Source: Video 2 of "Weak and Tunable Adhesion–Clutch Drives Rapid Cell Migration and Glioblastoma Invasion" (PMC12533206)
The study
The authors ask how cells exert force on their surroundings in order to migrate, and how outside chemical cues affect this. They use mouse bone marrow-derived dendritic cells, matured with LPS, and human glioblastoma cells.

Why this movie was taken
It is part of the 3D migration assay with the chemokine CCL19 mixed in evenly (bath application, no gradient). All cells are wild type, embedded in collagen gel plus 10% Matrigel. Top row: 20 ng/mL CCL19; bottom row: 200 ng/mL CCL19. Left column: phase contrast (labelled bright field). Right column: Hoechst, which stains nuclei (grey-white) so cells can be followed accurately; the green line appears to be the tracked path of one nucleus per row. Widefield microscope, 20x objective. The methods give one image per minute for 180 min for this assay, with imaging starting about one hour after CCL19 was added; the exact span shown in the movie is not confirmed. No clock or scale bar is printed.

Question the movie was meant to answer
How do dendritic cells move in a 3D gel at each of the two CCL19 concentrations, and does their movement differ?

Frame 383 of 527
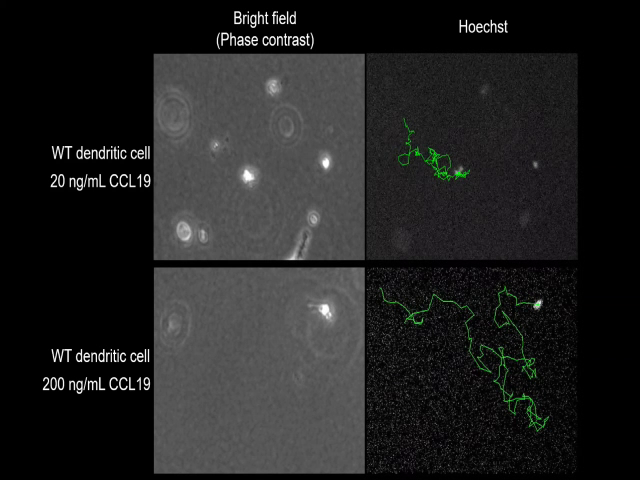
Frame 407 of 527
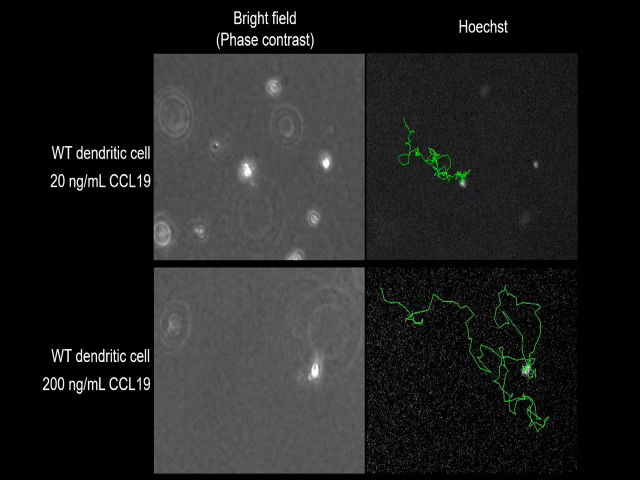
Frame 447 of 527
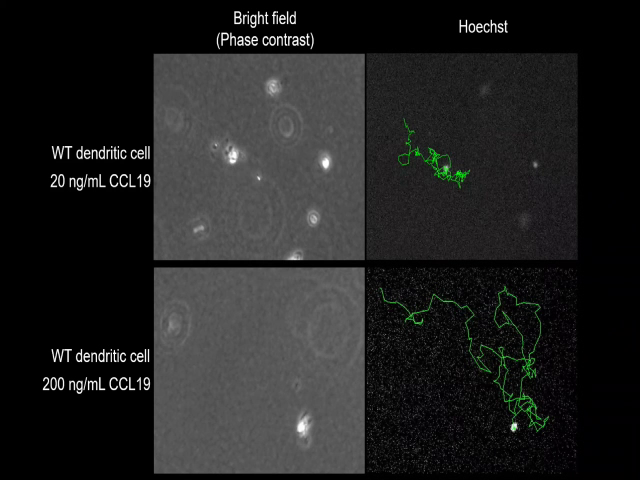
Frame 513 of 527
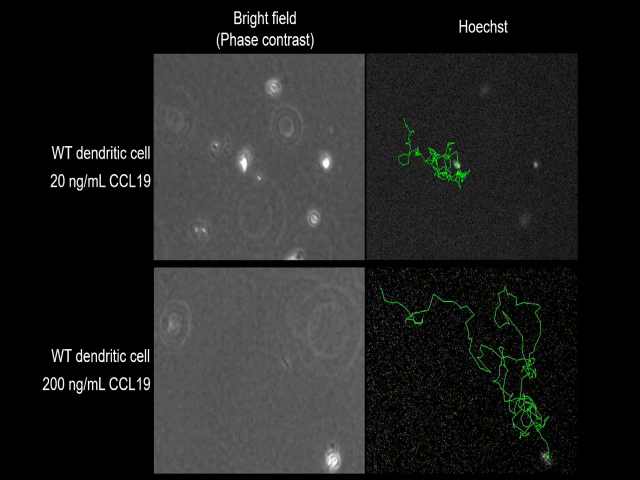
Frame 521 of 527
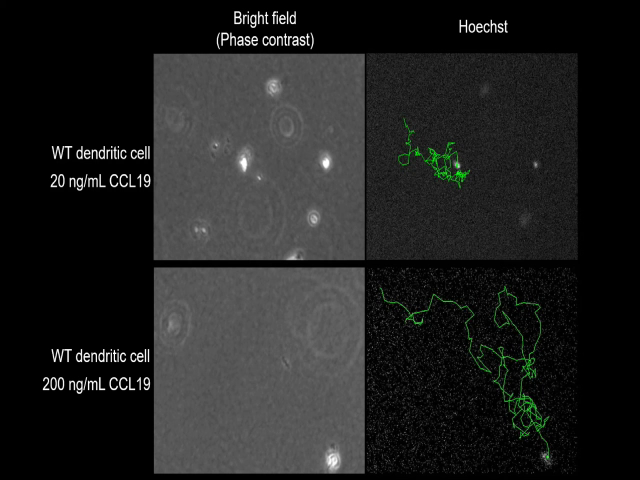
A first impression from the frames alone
A small body with no resolved nucleus keeps stretching and shortening after its larger partner leaves. Seen: after the larger body moves off, the small body appears as an irregular piece (402-407), two bright dots (417-431), one elongated streak (446-447), then two dots again (461 to the end). No distinct Hoechst nucleus is seen there. Established: nucleus-free leukocyte fragments can remain contractile and even migrate. Inference: this may be a contractile cytoplast shed during 3D crawling. Alternatives are an apoptotic fragment, a piece still tethered to an unseen process, or focus changes.

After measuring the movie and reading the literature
Piece left by a dendritic cell keeps reshaping
In one movie, a small piece that split from a crawling dendritic cell kept changing shape on the spot for about half an hour, but whether it lacks a nucleus and contracts by itself could not be settled.

What could not be tested comes first. Nothing in this movie labels membrane, actin or cell death, and there are no stacks, so contraction, full separation and cause are inference. The check for a nucleus is weak: the same measurement failed to detect an obvious out-of-focus cell.

What is seen: a wild-type dendritic cell entering the 20 ng/mL field splits off a small body at about 134 min. A faint arm points to the partner for some minutes; then the piece is alone, and the partner leaves the field at about 156 min. The piece stays within 2 pixels of its place and rearranges: lobed, two dots, tilted streak, two dots, three lobes, two dots. From about frame 500 the movie is frozen.

The shape change exceeds artefact. Successive registered images differ by 0.067, against 0.001 or less for static and out-of-focus cells, so stage focus is not the cause. A small still dot gives 0.014-0.026, a narrower margin. The wording 'stretching and shortening' is only weakly supported: length varies 16.1 +/- 1.2 px, and dot spacing was not obtained. Local rotation remains possible.

No bright nucleus is left at the piece: 1.3 grey levels against 17-38 for focused nuclei. Before separation the pair shows one nuclear blob of 16-20 levels, which moves left as the partner does, but its vertical position at frames 388-393 fits the partner no better than the piece, and later positions are near noise. The faint residue at the piece is matched by spots elsewhere and by inert body A, so it says little.

Count: 2 of 3 pieces measured in this field reshaped. Body A, shed by the tracked cell, fluctuated at about 0.07 while apart, was touched again, and was later inert. No firm repeat was found in the one comparable movie.

I favour a shed, still active cytoplasmic piece (0.5) over a blebbing dying fragment (0.2), a hidden tether (0.13), rotation (0.09) or a small whole cell (0.08).

The source-paper passages and figures I examined report tracks and speeds only; Figure S1's pictures were not opened. The nearest opened work, PMC7265309, shows perturbed dendritic cells breaking into motile cytoplasts; PMC12307229 shows the same for Dock8 loss and scored wild-type controls. What is left as new is small: a non-migrating, reshaping piece from an untreated wild-type cell.

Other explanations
(1) Blebbing or dying fragment, 0.2. For: bright dots, no migration, faint Hoechst-channel residue, body A ends inert. Against: the parent keeps crawling; no bright condensed DNA. Bleb and contraction cannot be told apart at one image per minute.
(2) Still tethered to an unseen process, 0.13. For: arm at 390-398; the tracked cell trails a long thread at frames 173-239. Against: no tether seen after ~406, no net dragging, change continues after the partner leaves.
(3) Vertical movement or rotation of a rigid two-part body, 0.09. For: the long axis hardly changes. Against: three lobes and side arms appear; neighbours show no focus drift.
(4) A small whole cell that travelled with the partner, its nucleus defocused, 0.08. For: insensitive nucleus test and ambiguous nucleus position at 388-393. Against: after the partner leaves nothing near the earlier 16-20 levels remains, and the piece is in fair focus.
Frame duplication explains only the frozen tail.

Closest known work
Nearest, opened in passages: PMC7265309. Dendritic cells in collagen fragment after nocodazole and rupture into motile pieces; Lfc-/- cells auto-fragment into migratory cytoplasts in >25% of cells in branching channels. Same: active dendritic-cell pieces. Differs: perturbed cells and migrating pieces.
PMC12307229, opened in passages: Dock8-/- dendritic cells in 1.7 mg/mL collagen fragment at a high rate, and leading-edge fragments are often motile (11 front, 25 rear scored). WT cells were scored too; I did not obtain their rate, so WT fragmentation may already be on record.
Abstract only: PMC4552846 (blebbing anucleate fragments, including leukocytes), PMC13419584 (neutrophil cytoplasts, preprint), PMC7806483 (neutrophil trails).
Left as new: only that a piece from an untreated WT dendritic cell reshapes without migrating.

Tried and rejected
The first tracker jumped to the departing partner. The early body A track (net 13 px) may include its parent and is not used as movement. Panel offsets near +242 px were wrong, replaced by +210. Dot spacing failed on a NaN. The Hoechst disc at 373-381 (9.8) may include the partner's nucleus and is not assigned. The out-of-focus-cell control failed (0.34), which limits the nucleus claim. Global focus drift rejected. No scale bar, so no micrometres. Video S5 KO: no firm repeat.

